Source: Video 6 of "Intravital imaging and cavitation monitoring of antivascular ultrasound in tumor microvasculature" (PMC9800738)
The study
The authors implant human FaDu squamous carcinoma cells in dorsal skinfold window chambers in anaesthetised nude mice. They image vessels by multiphoton microscopy while focused ultrasound drives injected microbubbles (Definity) at 1, 2 or 3 MPa, and record the acoustic emissions.

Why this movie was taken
It is an example of tumour tissue treated at 3 MPa, the highest pressure. Red is 2 MDa TMR-dextran injected into the blood; green is GFP in the FaDu tumour cells. Red blood cells appear as dark voids in the dye. It is a single panel, one optical plane (chosen at 30-75 µm depth), about 1.08 s per frame for about 5 min, with a clock printed in the frames. Ultrasound (about 1 MHz, one 5 ms pulse every 10 s for 3 min) starts about 10 s after microbubble injection. Scale bar 100 µm.

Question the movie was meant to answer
What, if anything, happens to the vessels, the dye and the blood flow during and after ultrasound exposure at this pressure, and when?

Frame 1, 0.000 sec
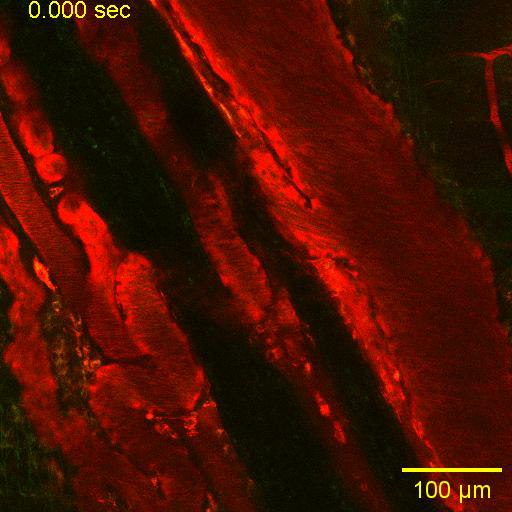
The system is the blood supply of a FaDu carcinoma growing in mouse skin, where a thin endothelium separates flowing blood from tumour tissue. The 2 MDa dextran is too large to cross an intact wall readily, so it marks plasma, and leaked dye would report a breach. Ultrasound makes injected microbubbles oscillate and, at high pressure, collapse violently. The experiment asks whether that stress at 3 MPa opens vessels, constricts them or stops flow.

At the start, the vessels are filled and apparently perfused. Fine striations cross the lumens of the huge vessel, over 100 µm wide, and of the straighter vessel at the left, as expected when unlabelled red cells move during the scan. Brighter lumen along the huge vessel's margin probably carries plasma-rich blood, perhaps from a tributary joining where the thin dark partition ends. The neighbouring vessels bulge and twist, typical of tumour vasculature, and their rounded segments may be loops crossing the plane. A roughly 10 µm capillary lies beyond the huge vessel.

Most tissue between vessels is dark, so the dye is largely retained; bright perivascular specks may be cells that took up dextran earlier. GFP is faint, so few tumour cells are evident in this plane. I see no clear injury, and one frame cannot establish flow speed or direction.

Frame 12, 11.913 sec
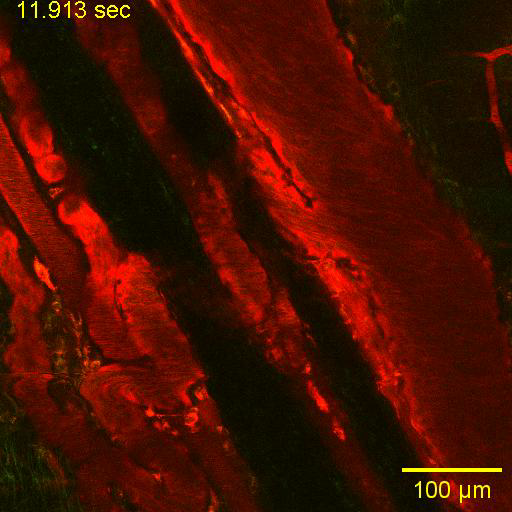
The first ultrasound pulse probably reaches the tumour about 0.8 seconds into this scan, near 12.7 seconds, jolting the vessels before any leak is evident. Through 10.8 seconds the vessels keep their calibre and their lumens stay striated, consistent with continuing red-cell flow. Then, partway through one scan, the tissue abruptly goes out of register. Above the break the vessels match their earlier outlines. Below it, the leftmost vessel and neighbouring tissue are offset and distorted, and the wide vessel beside them shows curved, swirling bands.

Because the scan runs down the field over about a second, this probably records radiation force, perhaps with bubble activity, pushing the tissue sideways or in depth, followed by elastic recoil. The curved bands could be stirred blood, but a moving wall drawn line by line would look similar. Farther down, some perivascular specks lie near their old positions, suggesting partial recovery, while the lowest left vessels remain altered. No dye cloud enters the dark tissue, so neither rupture nor lasting deformation is established yet.

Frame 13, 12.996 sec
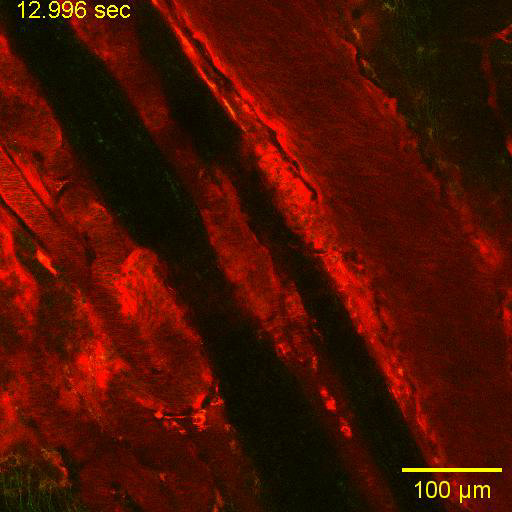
The first pulse has probably breached vessels in at least two places within about a second, while some segments balloon. Between the leftmost vessel and its wide neighbour, tissue that was mostly dark now holds diffuse dextran and a dense pool roughly 40 µm across, and the leftmost vessel's lower wall is no longer distinct. Across the field, a new bright focus about 25 µm across bulges from the huge vessel's far wall. Such a large tracer escaping this fast fits physical tears, probably from violent bubble activity, better than slow transport across endothelium.

The rounded loops beside the straight left vessel, about 28 µm wide a second ago, give way to a dim, round-edged body about 60 µm wide, and the upper middle vessel is about 15% broader. Walls that have lost their strength would bulge like this. A depth shift contributes, since the distant capillary fades, but the elongated perivascular cell and the bright specks below the wide vessel remain recognisable, so the plane has not simply moved to different tissue.

The damage is patchy. The dark bands stay largely dye-free, and striations persist in the straight left vessel and several other lumens, consistent with continuing flow.

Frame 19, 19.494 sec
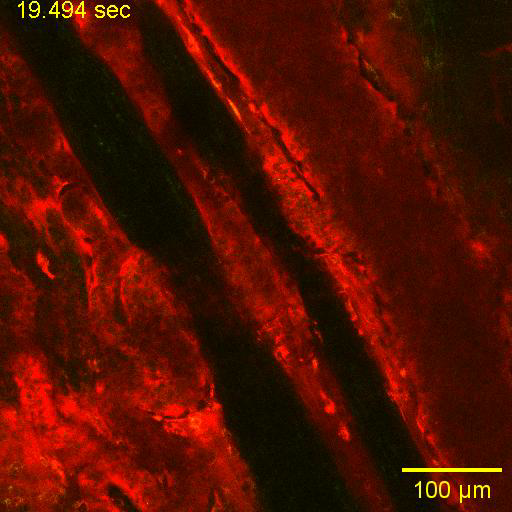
The breaches stay open between pulses, plasma keeps pouring into the tissue, and the straight left vessel collapses. Its striated lumen ends abruptly by 14 seconds, narrows to a remnant by about 15, and is gone by about 17, leaving bright strands around dark spaces. Constriction, or emptying through a tear, could each do this. The first dense pool disperses and shifts downward within two to three seconds. Dextran then brightens across the lower left, including a deposit just beyond the wide vessel's lower wall. With no new jolt visible, blood pressure is probably driving plasma through the torn wall. The leak stops sharply at the neighbouring dark band, so that tissue probably resists or lies outside the spreading path.

Beyond the huge vessel's far wall, dye-free tissue gains a haze from 14 seconds that has doubled in brightness by 19.5. It spreads near the focus that burst out at 13 seconds, so a second leak is likely, although a depth shift may add to it.

Flow is also failing. In the wide vessel, swirling streaks give way by about 17 seconds to a granular texture, consistent with red cells slowing or stalling. Streaks weaken in the huge vessel too. The upper middle vessel stays about a quarter wider than before the pulse.

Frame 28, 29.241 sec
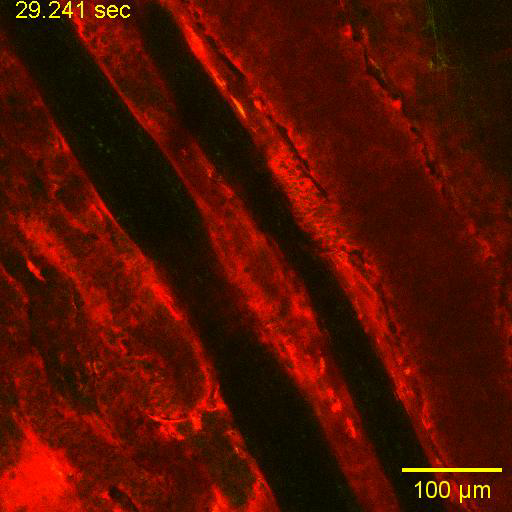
The second pulse probably arrives near 22.7 seconds, ten seconds after the first, and rearranges the damaged region within one scan. The bright strands around the collapsed straight left vessel blur away, while the scattered dextran at the lower left gives way to a dense pool. That pool keeps brightening through 29 seconds, so plasma is probably still escaping there, although displaced tissue could also bring another part of the leak into the plane. The deposit beyond the wide vessel's lower wall shrinks and a dye-poor patch appears, so leaked plasma is being redistributed or shifted out of view, not simply accumulating. The haze beyond the huge vessel's far wall also keeps growing.

The middle vessel dilates further. Its upper part is now about 45% wider than before ultrasound, and its lower stretch, previously little more than scattered flecks, fills up to the dark bands. A weakened wall giving way, or blood escaping along a cleft, would each do this; a depth change may add to it. Its lumen is brighter and mottled, consistent with sluggish flow.

Some blood still moves. Curved streaks return in the wide vessel, then a bright rim forms around a darker, swirling core, probably plasma separating from red cells in an eddy. Striations sharpen in the huge vessel's brighter margin, so the earlier slowing was not a lasting arrest.

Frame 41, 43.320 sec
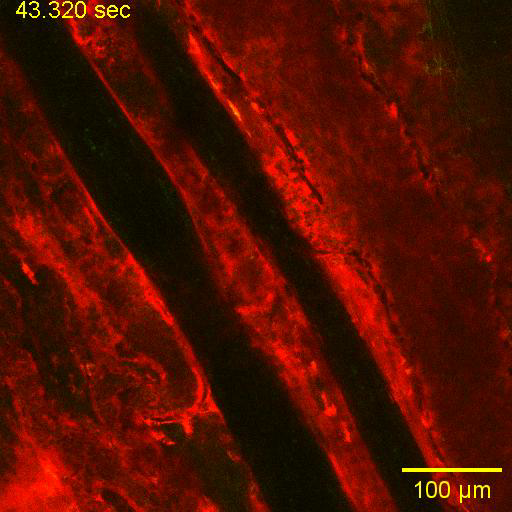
Blood is now stagnating in the vessels beyond the leak. In the middle vessel, mottling becomes a coarse network of dextran around dark islands, and from about 37 seconds the same islands and a bent plasma streak stay almost in place from scan to scan. Flowing cells would not hold such a pattern, so red cells have probably clumped at low shear, squeezing plasma into the gaps. Lost pressure, upstream constriction or blockage could each explain the stall.

The wide vessel's curved strand and dark core also persist, so the swirl I read as an eddy is now better explained as nearly stationary, separated blood. In the huge vessel's bright margin, striations turn granular by about 41 seconds, while its downstream part brightens, consistent with slowing and plasma enrichment.

The lower-left pool dims and loses its sharp outline, suggesting spread or a depth shift. Pulses were due near 32 and 42 seconds, but no comparable jolt or new breach is visible.

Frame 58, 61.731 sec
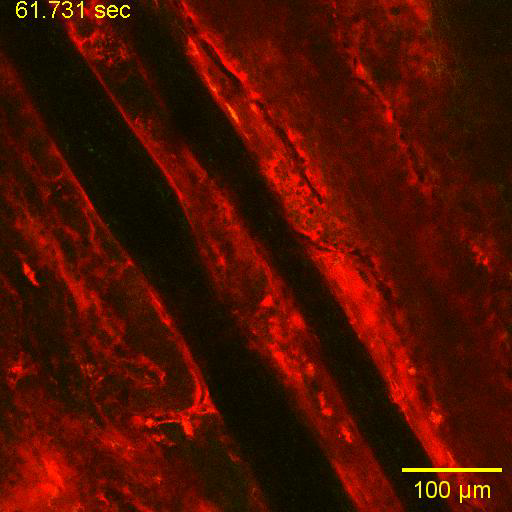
Flow now seems close to arrest in the middle vessel and in the bright margin of the huge vessel, where blood is slowly separating into packed red cells and plasma. In the middle vessel, the network of dark islands loosens until about 50 seconds, then settles into larger dark patches beside a compact plasma pocket. That pocket stays nearly in place through 61.7 seconds, so the remaining motion is creep rather than through-flow.

In the huge vessel's margin, round voids a few micrometres across, about red-cell size, become separately visible just upstream of the thin partition. Cells moving quickly would smear during a scan, so these are slow or stopped. Beyond the partition, the lumen stays bright and smoother, probably because plasma passes or collects there with fewer cells.

The two leaks part ways. Dextran thins out in the wide vessel and the lower-left pool, so leakage there has probably slowed as driving pressure falls. Beyond the huge vessel's far wall, dextran brightens again after about 52 seconds, by more than a third, and surrounds small dark voids, so blood is probably still escaping there; focus drift could contribute. The pulse due near 52 seconds gives no visible jolt, but the tissue steps sideways by a few micrometres at the very end of the last scan, as the next pulse falls due.

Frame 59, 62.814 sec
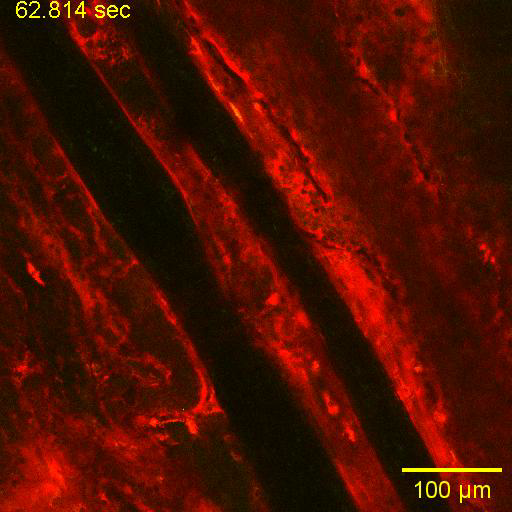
The sixth pulse probably moves the tissue, and the stagnant blood moves with it, which supports near-arrest of flow. The step began abruptly near the end of the previous scan, at about 62.6 seconds, almost exactly five ten-second intervals after the first jolt, so ultrasound explains it better than a chance breath. Most structures are now displaced together by roughly 5-7 µm, including the elongated perivascular cell, the distant perivascular specks and the lower wall of the wide vessel. The shift looks small near the bottom of this scan mainly because that part had already moved in the one before, so the tissue has not yet recoiled.

In the middle vessel, the compact plasma pocket travels with the walls instead of along the lumen, so blood there has no appreciable through-flow. Just below it, plasma forms a clearer rim around a dark patch, and the red-cell-sized voids in the huge vessel's margin regroup slightly, which could be slow creep or a small depth change.

The lower-left pool does not grow. Beyond the huge vessel's far wall, the dextran haze is a little brighter again, so that leak probably continues.

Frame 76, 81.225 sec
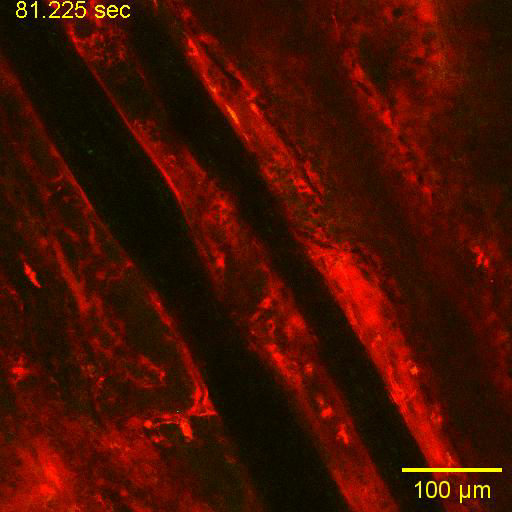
Dextran beyond the huge vessel's far wall peaks at about 70 seconds, roughly a quarter brighter than at the last pulse, then begins to fade. Small dark voids lie within it, so it probably holds escaped blood, with leakage slowing as pressure falls; a depth change may contribute. The broad lumen beside it dims steadily, as expected if plasma is lost or red cells pack.

Blood in the middle vessel remains nearly stationary. The compact plasma pocket keeps its place relative to the walls but fades into a short strand by 81 seconds. The dark patch just upstream becomes more distinct, while plasma outlines a small ring just downstream. Settling and red-cell clumping probably drive this; slow focus drift could add to it, since the tissue has also slid sideways by several micrometres.

The two sides of the huge vessel's partition diverge further. Upstream, dextran dims from about 66 seconds and the red-cell-sized voids lose contrast, probably as cells pack or leave the plane; downstream, the lumen stays bright and plasma-rich. Short slanted streaks appear there at 81 seconds, but stationary perivascular specks are streaked too, so tissue motion explains them better than restored flow.

The lower-left pool does not grow, and the pulse due near 72 seconds leaves no visible jolt.

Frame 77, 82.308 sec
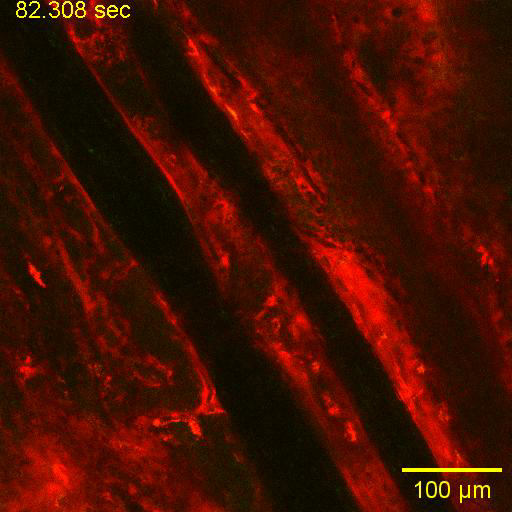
The stagnant blood again rides with its vessel walls, so flow in the middle vessel remains nearly arrested. The plasma strand, the small ring and the bright flecks farther along this vessel all shift sideways with the surrounding tissue, while their spacing and arrangement stay almost unchanged. Flowing blood would have moved along the lumen and broken up that pattern.

The eighth pulse probably causes the shift. Tissue scanned in the first third of a second is still in place, then the displacement starts near 82.6 seconds, seven ten-second intervals after the first jolt, and grows to about 5 µm at the elongated perivascular cell and 8-9 µm near the bottom. A breath would be unlikely to keep that time. The growth over most of a second means the tissue goes on moving long after a 5 ms pulse has ended.

The slanted streaks in the huge vessel's downstream lumen and in the distant perivascular specks fade together, supporting tissue motion rather than restored flow. The lower-left pool moves with the tissue without clear growth, and no new breach appears.

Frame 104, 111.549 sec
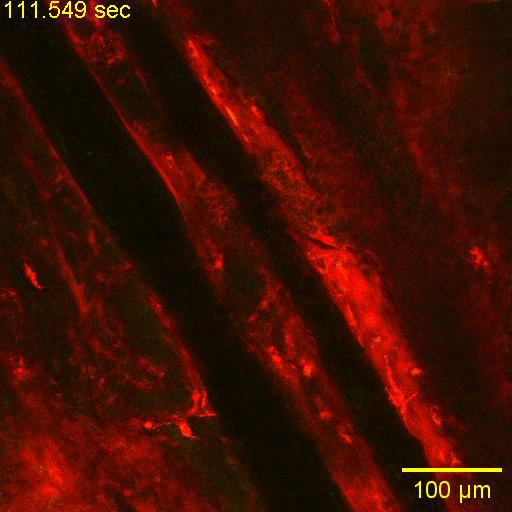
Stasis in the middle vessel now looks sustained. The bright plasma flecks along its lower part keep their order and spacing for 29 seconds, moving only with the walls. Plasma signal dims around them, the small ring fades, and the dye-poor patch upstream grows more distinct. Red cells are probably settling and packing where no shear disperses them, although a slight depth change would also dim the lumen.

Around the huge vessel, the tissue probably shifts or tilts in depth. Between about 97 and 102 seconds the beaded outline along its far side and the voids beyond fade, while a plasma strand and sharper dark cleft emerge at the partition. The distant perivascular specks persist, so the plane has not moved wholesale. Swelling from leaked plasma or slow relaxation could cause this; a pulse was due near 102 seconds, but I see no scan break.

Downstream plasma stays bright, and the lower-left leak does not clearly grow.

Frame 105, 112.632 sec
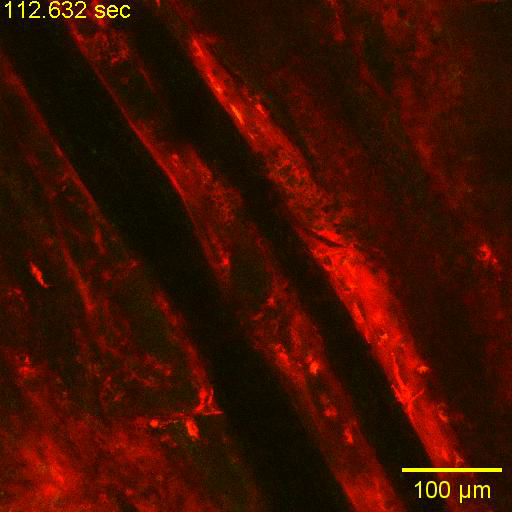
Blood in the middle vessel remains in near stasis, and another sideways movement of the tissue carries it along without driving it through the lumen. The plasma flecks along the vessel's lower part move about 6 µm with its walls and keep their order and spacing, while the red-cell-sized voids upstream of the huge vessel's partition stay clustered there.

The step began at about 112.5 seconds, late in the previous scan, where the bottom of the field had already moved. In this scan the displacement is roughly 4 µm at the top, 7 µm at the partition and 9 µm at the distant perivascular specks. With those near 62.6 and 82.6 seconds, it falls within about 0.2 seconds of the ten-second series begun by the first jolt, so ultrasound is very probably the trigger, by radiation force or by making muscle contract, although not every pulse gives a visible shift.

The dark cleft at the partition looks slightly clearer, probably from tissue strain or a small depth change. The lower-left leak does not visibly grow, so this movement opens no recognisable new breach.

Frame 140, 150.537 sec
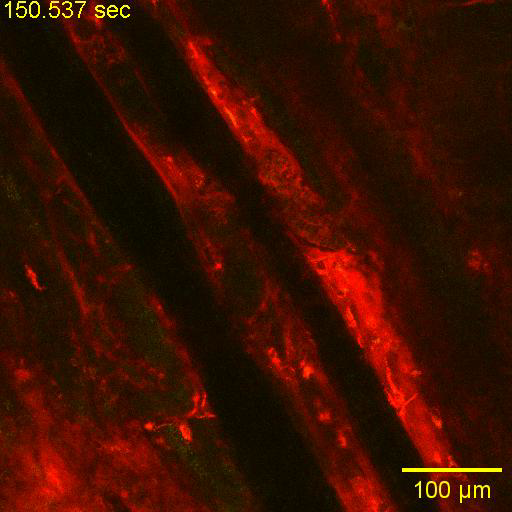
Stasis persists, and blood in the plasma-rich part of the huge vessel is now probably separating too. Downstream of the partition, the lumen was fairly evenly bright at 112 seconds. From about 132 seconds dye-poor patches emerge along its far side, leaving a compact bright plasma region next to the partition. The patches build gradually in place, so slow red-cell settling or clumping fits better than new inflow, which would sweep the pattern along the lumen. Upstream, the rounded cluster of voids stays recognisable, and the middle vessel's plasma flecks keep their order while moving with the tissue.

A depth change also contributes: the partition's dark cleft narrows, the distant perivascular specks dim, and faint GFP becomes slightly clearer near the lower-left leak. The fading of the huge vessel's broad lumen therefore cannot be assigned to lost plasma alone.

The leaked pool persists without clear growth, and pulses due near 122, 132 and 142 seconds produce no recognisable new breach.

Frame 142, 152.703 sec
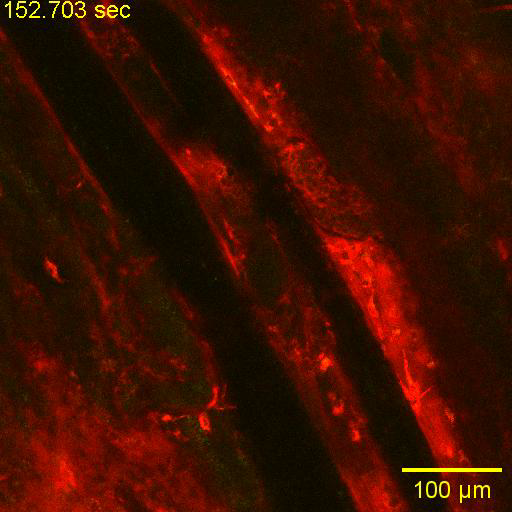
The tissue makes its largest sideways movement since the first pulse, yet the stagnant blood still travels with its vessels. Movement begins near 152.4 seconds, partway through the 151.6-second scan, which bends the walls of the middle and huge vessels. By the next scan the elongated perivascular cell and the partition lie roughly 20-25 µm from their earlier places, and the vessels' lower ends roughly 10-15 µm. The middle vessel's lower plasma flecks keep their order, so there is still no appreciable through-flow.

The onset again falls on the ten-second series, so the pulse very probably triggered it. A displacement outlasting a 5 ms pulse by most of a second is harder to explain by direct radiation force alone. A muscle twitch provoked by the pulse, or slow viscoelastic recoil of the tissue, fits better.

The plane also shifts in depth: wall streaks appear along the middle vessel, while cell-sized voids show in the plasma-rich lumen beside the partition and spread into a looser network upstream. These voids therefore need not mean new inflow. The lower-left pool does not expand, and I see no new breach.

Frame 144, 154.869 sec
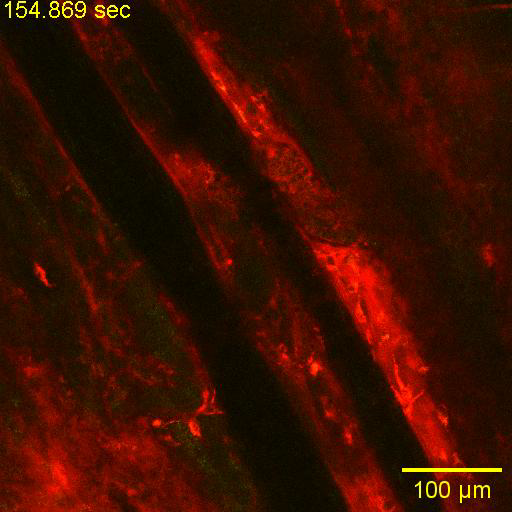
The tissue is probably relaxing slowly after the large displacement, and the stagnant blood comes with it. Over about two seconds, the elongated perivascular cell, the partition and the middle vessel's plasma flecks move together by roughly 10-14 µm, with less movement near the bottom of the scan. The flecks keep their order and spacing, so there is still no detectable through-flow.

The plane also seems to be returning in depth. Upstream of the partition, the loose network gathers back into the rounded cluster of red-cell-sized voids seen before the jolt, while wall streaks along the middle vessel fade. That supports reading the network at 152 seconds as a different slice of packed blood, not new inflow. The voids beside the partition persist.

Roughly 8-9 µm of the displacement still remains at the cell and the partition. A return this slow is consistent with a relaxing muscle twitch or with viscoelastic recoil, and does not decide between them. The lower-left leak moves with the tissue without clear growth.

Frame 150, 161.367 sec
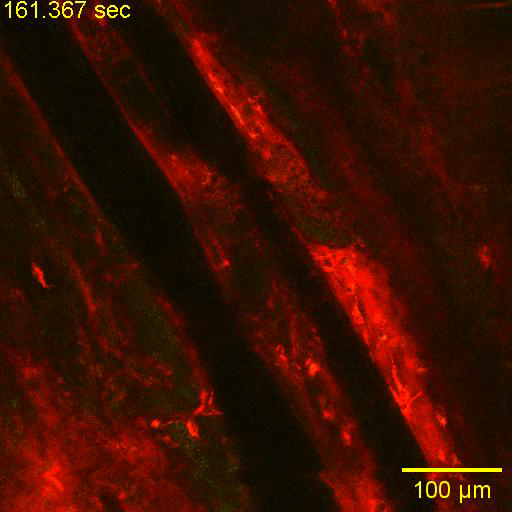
The tissue settles for about six seconds, then begins to move again at the end of the last scan as the next pulse falls due, so the large movements are linked to the ultrasound. Recoil slows to about 2-3 µm at the elongated perivascular cell and the partition, leaving both several micrometres from where they lay before the jolt. In the last lines of the final scan, near 162.4 seconds, the middle vessel's wall starts to step sideways and the leaked pool beside it distorts. That is ten seconds after the previous jolt; one partial scan cannot separate direct force from a twitch.

During the quiet phase, the middle vessel's plasma flecks keep their order and the leak does not clearly grow, so near stasis continues. Just upstream of the partition, a dye-poor patch with faint GFP-channel signal gradually replaces dim lumen. Tumour tissue is probably tilting into the plane there, so my thin partition may be the edge of a tissue wedge, although autofluorescence could contribute.

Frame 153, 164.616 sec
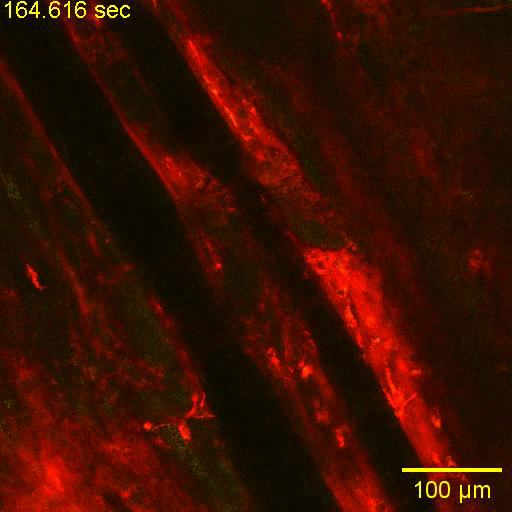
The tissue completes the jolt that began at the last scan and then relaxes, but it moves in the opposite direction to the displacement at 152 seconds. By 162.5 seconds the elongated perivascular cell, the middle vessel's plasma flecks and the partition lie roughly 18-20 µm from their earlier places; by 164.6 seconds about 60% of that is recovered. A steady push by radiation force should drive the tissue the same way each time, so the reversal makes a muscle twitch provoked by ultrasound somewhat likelier, because different fibres could pull in different directions. Recoil from a changed, torn tissue remains possible.

The stagnant blood goes out and back with its vessels. The flecks keep their order and spacing, and a ring-edged void beside the huge vessel's wall stays there through the recoil, so even this strong shaking does not visibly restart through-flow. Streaks along the middle vessel's wall sharpen and then soften, as expected if the plane briefly shifted in depth. The dye-poor wedge at the partition persists, and the lower-left leak shows no clear growth or new breach.

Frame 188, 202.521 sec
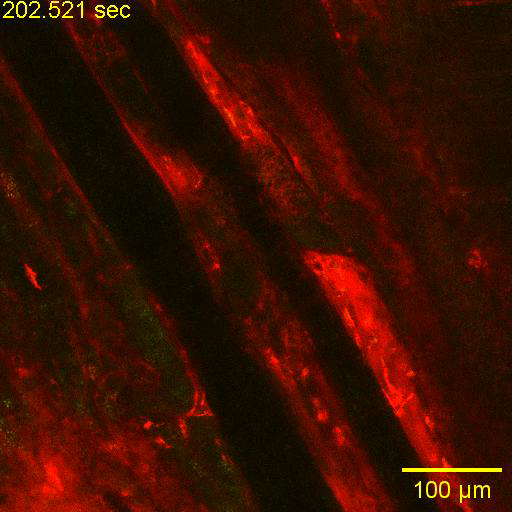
The ultrasound course is ending, by its schedule at roughly 182-192 seconds, and the middle vessel shows no reperfusion: its lower plasma flecks keep their order for 38 seconds. The last recognisable jolt comes at about 182.3 seconds, where the tissue moves 3-5 µm in the same direction as at 162 seconds and the blood moves with it; nothing comparable follows near 192. In the huge vessel's plasma-rich part, the cell-sized voids thin out and the lumen becomes smoother, probably as red cells settle below the plane.

Beyond the upstream part of that vessel, a band of dextran brightens gradually from about 171 seconds, while a dark cleft opens beside the lumen and a thin plasma strand appears along it by 196 seconds. A neighbouring vessel may be refilling or tilting into the plane, or leaked dye may be spreading along a tissue boundary. The slow onset and changing GFP-channel wedge favour some tilt, though the distant perivascular specks stay put.

Upstream, the void cluster dims into fine, curved streaks at 202 seconds, with the surrounding tissue still. These are probably red cells starting to creep, although a new slice of packed blood is possible. The lower-left leak persists without clear growth.

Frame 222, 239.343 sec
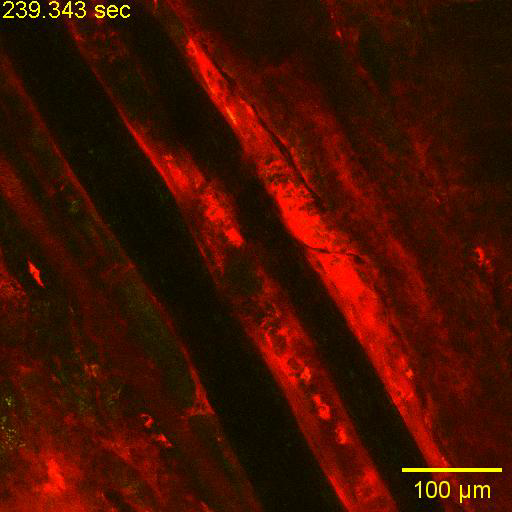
About ten to twenty seconds after the ultrasound course, blood abruptly starts moving again in parts of the stalled vessels. Within roughly four seconds of 202.5, plasma nearly doubles in brightness in the middle vessel's upstream part and floods the dye-poor zone at the huge vessel's partition, with curved streaks as moving red cells would give. Walls, flecks and perivascular cells stay put, so sudden local inflow explains this better than slow tilt. The upstream pattern keeps changing from scan to scan through 239 seconds. Yet inflow stops short: from about 221 seconds a compact plasma pocket forms against the dark patch, and the flecks beyond keep their order. Packed red cells probably plug the vessel there.

The straight left vessel also reappears as a dim band along its old course. By the end its fine cross-striations are back and its pattern varies between scans, so red cells are probably flowing through it again, although a depth change may have helped reveal it.

The GFP-channel wedge vanishes as plasma arrives and the partition returns as a thin dark line. This weakens my reading of it as the edge of a tissue wedge; packed red cells, or a thin wall between adjoining lumens, fit better. Dextran haze broadens beyond the huge vessel, so slow leakage there is possible. The lower-left leak persists without clear growth.

